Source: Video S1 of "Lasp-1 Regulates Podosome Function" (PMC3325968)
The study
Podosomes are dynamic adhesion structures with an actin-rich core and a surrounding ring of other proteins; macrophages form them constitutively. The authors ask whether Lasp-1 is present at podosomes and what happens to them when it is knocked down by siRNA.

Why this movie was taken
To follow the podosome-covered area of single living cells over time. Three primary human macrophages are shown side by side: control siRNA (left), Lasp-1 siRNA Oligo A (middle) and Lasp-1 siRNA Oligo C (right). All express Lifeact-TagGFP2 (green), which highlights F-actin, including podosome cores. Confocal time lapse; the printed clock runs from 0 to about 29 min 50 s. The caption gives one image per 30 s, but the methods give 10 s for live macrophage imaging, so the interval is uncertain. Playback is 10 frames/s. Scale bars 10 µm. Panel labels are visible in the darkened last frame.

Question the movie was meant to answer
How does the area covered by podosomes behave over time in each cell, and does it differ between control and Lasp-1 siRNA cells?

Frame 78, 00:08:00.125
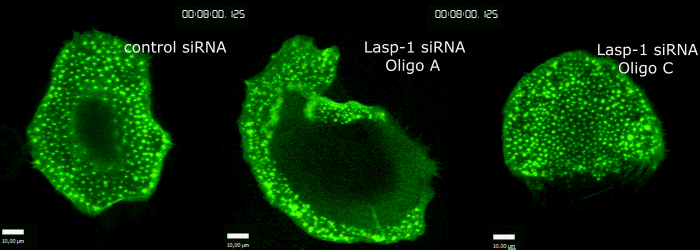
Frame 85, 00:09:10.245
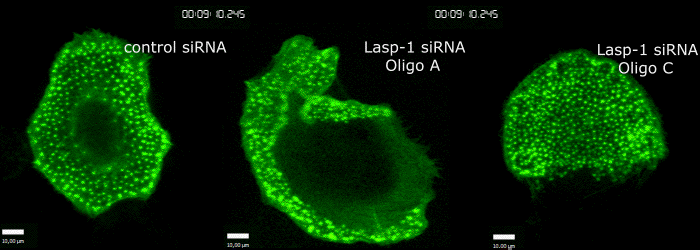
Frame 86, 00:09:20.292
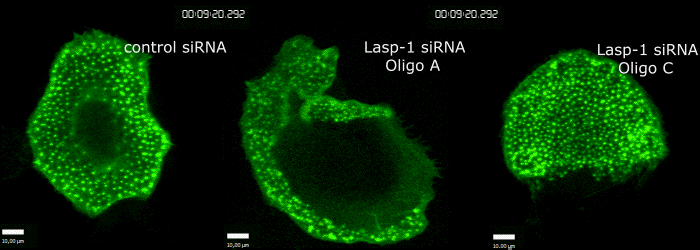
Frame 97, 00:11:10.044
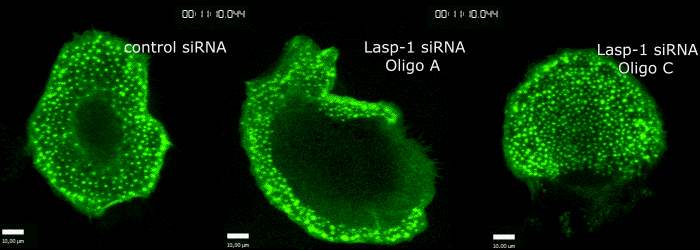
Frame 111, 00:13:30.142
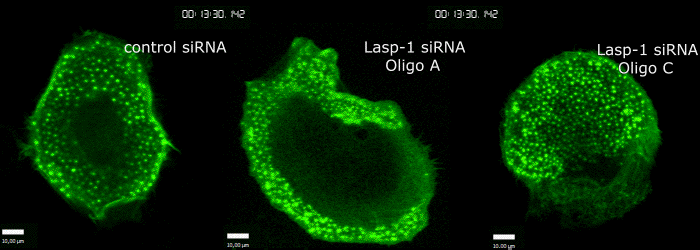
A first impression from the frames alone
Recurrent smooth F-actin bands form at the podosome-field border, resembling ventral actin waves. Frames show a smooth Lifeact band along the lobe's inner border at about 7 min, spreading down the crescent by 8-9 min and fading as the junction closes. Similar smooth borders appear on the lobe and crescent at about 17-19 min and vanish by about 19 min 20 s. An arc and ring follow at 21-22 min. The notes treat these as separate protrusions or folds. Their recurrence, position and fading suggest one excitable process that forms where podosomes meet bare membrane. Ventral Arp2/3 actin waves are known in other cells; that these are such waves, or that Lasp-1 loss favours them, is inference.

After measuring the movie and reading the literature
Smooth actin fronts sweep across one macrophage's underside
In one of three filmed macrophages, a Lasp-1 siRNA cell, smooth bands, patches and rings of actin advanced at about 3-5 micrometres per minute into podosome-free areas in four episodes; what drives them, and whether Lasp-1 matters, is untested.

What could not be tested comes first. One cell per condition was filmed, with one F-actin reporter in one plane. No membrane, Arp2/3 or depth signal exists, so wave mechanism, excitability and any role of Lasp-1 are untested. The timing test I could run did not help the claim: cores appear a median of 70-160 s after a front, in 27-75% of covered pixels, but established field scores 0-115 s and 18-60%.

What is seen holds. In 1 of 3 cells, Oligo A, the border between the podosome field and the dark interior carries smooth Lifeact bands in four measured episodes, while cores a few micrometres behind are sharp. Frames are 10 s apart by the clock.

The first band starts near frame 68, runs down the crescent and moves inward at 4.2 µm/min, with a crest about twice the level just behind it. A similar band on the edge cluster faces it; when a narrow gap remains both fade, by frames 91-92, and 74% of the covered pixels switch off again. From about frame 127 new fronts move at 3.6-3.7 µm/min and most of the gained area persists. At 147-152 a streak, possibly joined to the field by a faint line, becomes a disc and a hollow ring, 11 to 67 µm² in 40 s, then merges with the cluster. The crescent later forms an arc and ring at about 3-5 µm/min with podosomes inside. Mutual loss on meeting is thus 1 of 2.

Similar speeds and spot-to-ring growth favour ventral actin-wave-like fronts (about 0.5). A lifted membrane spreading back onto the glass (0.3) would look much the same; unresolved rosette expansion is 0.15.

I see no matching band in the sampled control or Oligo C frames, but four objective counts failed; the last lists 16 advances in Oligo A, 17 in Oligo C and 8 in control. Nothing here links the fronts to Lasp-1.

Fig 4 of the source paper outlines the podosome area of what appears to be this cell and reports greater area variability; I found no mention of bands or rings. The nearest known work proposes actin waves as organisers of osteoclast podosome patterns; waves are also known in macrophages on IgG. What is left as new is the setting, in one cell: a new case of a known kind.

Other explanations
1) Re-adhesion or spreading of lifted ventral membrane (inner lamellipodium or ruffle), ~0.3. FOR: dark interior with sharp border that later brightens; this speed also suits lamellipodia (general knowledge); a touching-down patch would be a disc with an actin rim; closing edges would lose their bands, and patches would merge. AGAINST: an island apparently separate from the field. Not excluded.
2) Ordinary podosome rosette/ring expansion with unresolved cores, ~0.15. FOR: cores inside the rings at 160-176; 0.5 µm pixels and compression; core fractions like the field's. AGAINST: nearby cores resolve in the frames where the episode 1 band is smooth. Overlaps with the best reading.
3) Focus drift, splice or scaling, ~0.05. AGAINST: fronts move locally and continuously while neighbouring cores stay sharp; brightness steps are single-frame.
Separate question: Lasp-1 loss as the cause is untested, with one cell per condition. Oligo C, the second knockdown, shows no matching bands by eye, which speaks against a general knockdown effect; the control has little bare border to invade.

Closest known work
NEAREST: PMC5979552 (opened, passages): osteoclast review; Arp2/3-dependent actin flow in podosome clusters, rings and belts (3.3 µm/min in the zipper-like structure), an actin patch preceding the sealing zone, and the proposal that self-organised actin waves drive podosome pattern transitions. Left as new: only the cell type and setting, an unstimulated primary human macrophage with fronts at the podosome-field border, in one cell.
PMC5550915 (opened): travelling actin waves in podosome-free areas of RAW-derived osteoclasts; proposes that they drive podosome-field evolution.
PMC12111861 (opened, passages): circular ventral actin waves of macrophages on IgG; differs in stimulus, no podosome-field advance in passages read.
PMC4370635 (opened, passages): podosome-rosette-like F-actin rings expanding as waves in ARF6-activated breast cancer cells.
PMC3206032 (opened, passages): U2OS ventral waves, unrelated to podosomes.
PMC5765046 (opened, passages): de novo assembly and fission of rosettes in Src fibroblasts.
PMC10202956 (opened, passages): wave-like coordination among existing podosomes, a different phenomenon.
PMC7140849 (opened, passages): model of basal actin rings and podosomes.
Seen in searches only: PMC13142426, PMC9329332, PMC5062568.

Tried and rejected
All between-cell measurements failed or went against specificity. Two smooth-band detectors fired over dense podosomes in all three cells. The arc-wise crest ratio gave 0 of 159 positive frames in Oligo A, where bands are visible, against 14 in control and 7 in Oligo C, so it is invalid and certainly not support. The strip front-advance counter listed 16 events in Oligo A (8 lines), 8 in control (8 lines) and 17 in Oligo C (7 lines), with Oligo C crest ratios up to 3.09; control events reflect at least partly a wandering threshold at the nucleus, Oligo C ones its field recovering and edge moving. Taken at face value it does not single out Oligo A.
The core baseline removed the claim that cores follow the front faster or more often than in ordinary field. The fixed-centre ring profile was dominated by inner cores and showed no clean expansion; the 'ring' threshold line in a check failed (slope 0, r undefined). Rays were used instead; their plateau near 19.8 µm is the search limit. A check kymograph axes are ~10% too small. A suspected control ring at frame 58 was ordinary clustered podosomes.

